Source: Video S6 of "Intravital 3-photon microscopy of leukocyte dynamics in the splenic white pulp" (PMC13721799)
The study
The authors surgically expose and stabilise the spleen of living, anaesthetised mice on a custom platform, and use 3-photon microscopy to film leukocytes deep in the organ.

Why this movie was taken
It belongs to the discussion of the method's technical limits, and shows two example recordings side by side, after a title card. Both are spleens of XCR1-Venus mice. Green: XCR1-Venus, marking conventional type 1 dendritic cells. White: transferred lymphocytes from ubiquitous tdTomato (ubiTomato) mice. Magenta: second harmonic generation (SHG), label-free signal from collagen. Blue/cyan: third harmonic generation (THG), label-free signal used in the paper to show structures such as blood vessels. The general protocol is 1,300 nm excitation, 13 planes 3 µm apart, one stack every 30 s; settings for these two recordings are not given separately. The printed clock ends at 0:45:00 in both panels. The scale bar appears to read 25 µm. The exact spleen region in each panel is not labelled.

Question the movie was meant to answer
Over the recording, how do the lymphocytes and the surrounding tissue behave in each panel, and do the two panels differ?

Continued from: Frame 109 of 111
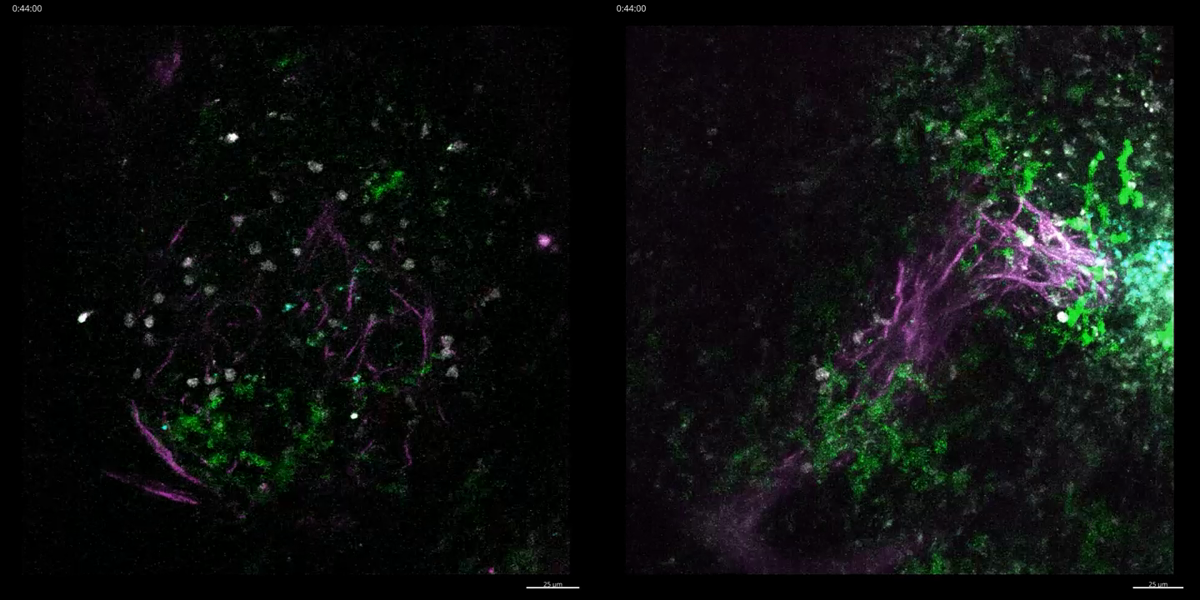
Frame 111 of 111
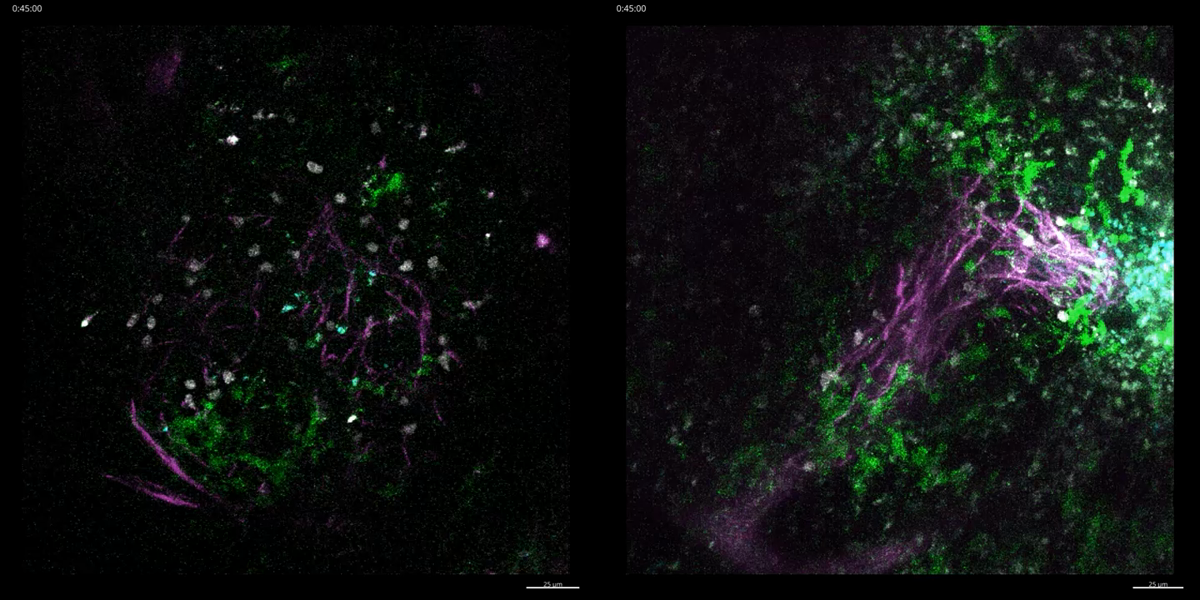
The first spleen ends with lymphocyte arrest widespread but incomplete. Over this last minute the bright cell beyond the mesh stretches slightly without travelling, and most compact cells keep their places beside steady outer collagen. A few next to the cDC1 network sit closer together, and mesh fibres reappear around them, so local crawling and a small depth change are both possible.

In the "constriction" spleen, the curved collagen past the near end recovers as fibres and dim lymphocytes sharpen across the field. The fading at 44:00 was therefore reversible, as expected if tissue moves back and forth through depth. The lymphocyte beside the lower cDC1 process still holds its place; contact and arrest remain indistinguishable.

Overall, the first spleen mainly loses cell displacement. Its tissue was not still: its collagen slid about 15 µm across the field over 45 minutes, too slowly and too uniformly to account for the early crawling. The second spleen mainly shifts through depth, with slow lymphocytes throughout; its bundle moves sideways only about 8 µm, mostly in the last third. Poor oxygen or perfusion could explain the arrest, and contraction or changing blood volume the shifts. Neither cause was measured, and sustained in-plane shortening never appeared.

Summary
In splenic white pulp, lymphocytes crawl through stroma and scan dendritic cells, which requires a supplied, stable tissue. In the first spleen, nearly half of tracked lymphocytes shifted more than 5 µm in 2.5 minutes at the start, a quarter by about 3-5 minutes and a tenth or fewer between 10:00 and 20:00. Arrest then stayed widespread but incomplete: small groups inside the mesh and on the outer curved fibre regrouped until the end. One bright cell beyond the mesh never moved, so it does not date the arrest. The same measure in the authors' own white-pulp recording stayed at 16-33% for 40 minutes. The first spleen's collagen also slid about 15 µm across the field. In the "constriction" spleen, cDC1s, lymphocytes and collagen repeatedly faded and returned together. Around 28:00-31:00 cDC1 signal roughly doubled at both ends of the bundle and THG first appeared past its far end; after about 34:00 the near-end cDC1 cluster thinned as branched far-end cDC1s sharpened, and THG climbed again from 38:00 to the end. Collagen landmarks along the bundle kept their spacing to within about 3%, while more of its far end came into view. One cell crawled along a fibre at 34:00-36:00, while others stayed put. Depth shifts affected both spleens.

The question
Partly. The spleens differ: the first loses lymphocyte displacement, mostly within the first ten minutes (frames 21-49; persistence in frames 63-111), although some cells keep rearranging and the tissue drifts slowly. In the second, few tracked lymphocytes displace at any time, usually a fifth or fewer, and the tissue components shift together, most clearly between frames 77, 101 and 111, where opposite changes at the bundle's two ends suggest tilting or sliding through depth. Constriction itself is not shown, since no sustained in-plane shortening appears; contraction outside this plane remains possible. The two problems may overlap. The tracking is two-dimensional and includes small static specks, so the percentages are approximate, and cells leaving the imaged depth are lost. Without measurements of oxygen, temperature or blood flow, the cause of arrest is not established.

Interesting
1. In the first spleen, stopped and moving lymphocytes lie close together (frames 88-111). Local oxygen supply or cell type could set who stops. I am fairly confident of the unevenness, not of its cause. Three-dimensional tracking of separately labelled T and B cells, with an oxygen probe and a flow dye, would test it.

2. In the second spleen, THG past the far-end cDC1s rises in two steps, at 27:00-31:00 and from 38:00 on. Blood-filled tissue such as red pulp may have entered the plane, since haemoglobin enhances THG near this excitation (PMC9879988), or local blood volume may have risen. The increase is clear, but its source is uncertain. Deeper stacks with a plasma dye and labelled red cells could separate these.

3. In the second spleen, one lymphocyte sits beside the near cDC1 cluster from 0:00 to about 25:00, and another beside a lower far-end cDC1 process from 31:00 to 45:00. Each could be a lasting contact or physiological arrest; confidence in either is low. Comparing antigen-specific with non-specific T cells, with a calcium reporter and nearby motility controls, would help distinguish them.

